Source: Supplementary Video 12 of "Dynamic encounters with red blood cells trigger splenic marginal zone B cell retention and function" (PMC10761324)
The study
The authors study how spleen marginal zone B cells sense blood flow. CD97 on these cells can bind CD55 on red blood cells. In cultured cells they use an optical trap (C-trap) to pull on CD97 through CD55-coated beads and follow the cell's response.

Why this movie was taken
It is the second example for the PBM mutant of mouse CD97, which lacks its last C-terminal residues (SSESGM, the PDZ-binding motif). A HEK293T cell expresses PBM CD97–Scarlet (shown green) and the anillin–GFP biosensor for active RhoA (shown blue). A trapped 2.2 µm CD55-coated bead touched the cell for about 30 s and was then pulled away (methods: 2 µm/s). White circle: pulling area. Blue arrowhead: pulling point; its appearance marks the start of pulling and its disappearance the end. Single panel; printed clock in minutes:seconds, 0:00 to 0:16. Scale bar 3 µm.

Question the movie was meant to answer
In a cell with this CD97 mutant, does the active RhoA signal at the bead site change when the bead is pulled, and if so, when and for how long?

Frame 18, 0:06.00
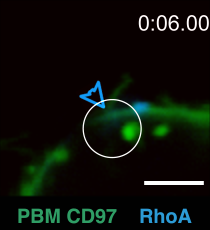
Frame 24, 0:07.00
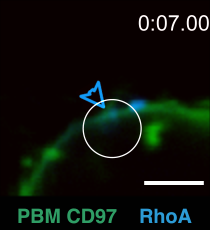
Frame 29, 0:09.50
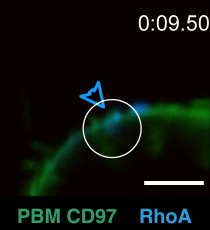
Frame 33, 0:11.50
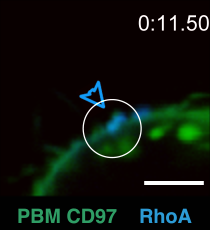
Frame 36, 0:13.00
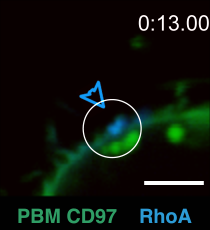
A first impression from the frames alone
PBM-mutant cell builds a transient active-RhoA patch after the pull marker, although the PDZ-binding motif is missing. Seen: the anillin reporter is faint at this cortex before the arrowhead, forms a small spot within about 1 s of it, steps up again from about 8.5 s, is strongest near 12-13.5 s and has mostly gone by 16 s. CD97 in the same membrane does not rise with it during the build-up. Inference: force on CD97 can probably still load RhoA without the PDZ-binding motif, through Gα12/13 and RhoGEFs. The slow peak 6-7 s after the marker suggests sustained or self-reinforcing loading rather than one brief pulse. Causality is not shown, because other cortical sites change over the same seconds and the bead is unseen.

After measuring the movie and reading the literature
Tail-clipped CD97 still switches on RhoA when pulled
In this cell a patch of active-RhoA reporter grows for about six seconds near the pulling point and then fades although CD97 lacks its PDZ-binding tail, a response the source paper already states and plots for 32 such cells.

What cannot be tested here comes first: the movies contain no force trace, uncoated bead, unpulled cell or Galpha12/13 knockout. Cause in this one cell, and mechanism, therefore remain inference.

The observation is real. At the cortex half a micrometre from the pulling point, displayed reporter is 1-3 units at the start, 26 just before the arrow, 94 one second after it, flat to 8 s, then 113 at 8.5 s and 189 at 12.5 s, falling to 85 at 16 s. CD97 there is about 50 early and 32 at the peak, so extra membrane does not explain the build-up, and nothing saturates. The patch more than halves by the end but has not gone.

Several measurements limit the reading. In 2 of 2 PBM movies reporter begins to rise before the arrow. The figure and the movie of the other PBM cell place the arrow half a second apart, and in this cell membrane leaves and re-enters the plane around the same time, so true onset is uncertain. In 2 of 2 PBM movies reporter also rises outside the circle: 38 against 79 units here, 47 against 55 in Video 11. Here, however, the second step is local: from 8 to 12.5 s the circle goes from 72 to 128 and left cortex only from 30 to 34. The fading accompanies falling CD97 and inward movement, so loss of focus may contribute, and Video 11 does not clearly fade before it ends.

Against the controls, reporter rises in the circle in 2 of 2 PBM and 2 of 2 wild-type movies, although one wild-type rise is weak and brief and the other is an abrupt saturated blob; the circle time course is flat in 2 of 2 T419G movies. Local loading through CD97 without the PDZ-binding motif is the best explanation, 65-70%, resting mostly on the paper's population data. Galpha12/13 coupling is known from human ADGRE5 sensors but is not tested in this assay. Self-reinforcement is unsupported.

None of this is new. The paper states that the PBM mutant induced RhoA activation, less sustained than wild type, cites this movie, and plots 32 PBM, 27 wild-type and 20 T419G cells. It also cautions that the Scarlet tag may obstruct PDZ access. What is left is only this cell's timing details and the spread beyond the circle, which the legends for similar movies call background. Low interest.

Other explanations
1. A wider cortical RhoA or reporter rise of which the patch is one part. For: outside gain in 2 of 2 PBM movies; from 5 to 7 s circle and left cortex rise together (core/left 3.6 to 3.2). Against: that ratio falls to 2.4 at 8-8.5 s and then climbs to 3.8 at 12.5 s because only the circle keeps rising; right cortex lags. About 20% as sole cause; likely contributes to the first seconds. 
2. Spontaneous flare coinciding with the marker. For: reporter spots exist before the pull in 4 of 5 other movies or elsewhere in the cell, and WT Video 7 has a single-frame spot of 204 in the circle before its marker. Against: population curve and T419G. About 10%. 
3. Plane change. CD97 vanishes at the circle's left side at about 2-5.5 s and returns, so it can fake part of the earliest gain; from 7 to 12.5 s reporter doubles while CD97 falls, so it does not explain the main build-up. It can explain part of the fading, as CD97 also falls and the cortex moves about 1 µm inward. 
4. Sliding of the neighbour spot: two separate tracks coexist at 7-12 s, so unlikely; exchange of reporter between them is not excluded. 
5. Sustained pulling versus self-reinforcing loading: cannot be separated without bead and force.

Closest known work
PMC10761324 (source, opened): same mutant, this movie and same conclusion with n=32; nothing of the main finding is left as new. It does not describe this cell's pre-marker gain, two-step rise or inward movement. PMC12384904 (opened in part): human ADGRE5 signals via Galpha12/13 after tethered-agonist exposure; shaking recruits beta-arrestin2 dependent on GPS and CD55; no PBM mutant or local RhoA imaging in the passages read. PMC13565010 (review, opened in part): the PBM binds DLG1 and mechanical stimulation weakens this by phosphorylation, a cytoskeletal role. PMC6976652 and PMC8191316 (abstract openings only, not opened): Galpha12/13 coupling in yeast; CD97-CD55 structure suggesting mechanosensing.

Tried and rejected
Rejected: overlay artefact (masked), saturation, green bleed-through (bright CD97 on the left has blue below 10), membrane pile-up, sliding neighbour. Withdrawn from my first version: a 'nearly constant' circle/left ratio of 3.2-3.6; the full series runs 2.4-3.9. Void: a check arrow-distance column (picked up the clock) and its Video 7 in-circle values near 202-206 (arrowhead pixels); a check peak positions before frame 24 (neighbour tail or arrow). Adverse or odd residues in a check: Video 9 has a gain of 13 at one spot where CD97 gained 35, so not reporter-specific; Video 10 has a constant step of 1 to 14 at the arrow's appearance, read as arrow edge. Values are display units, so fold changes are not photon ratios.

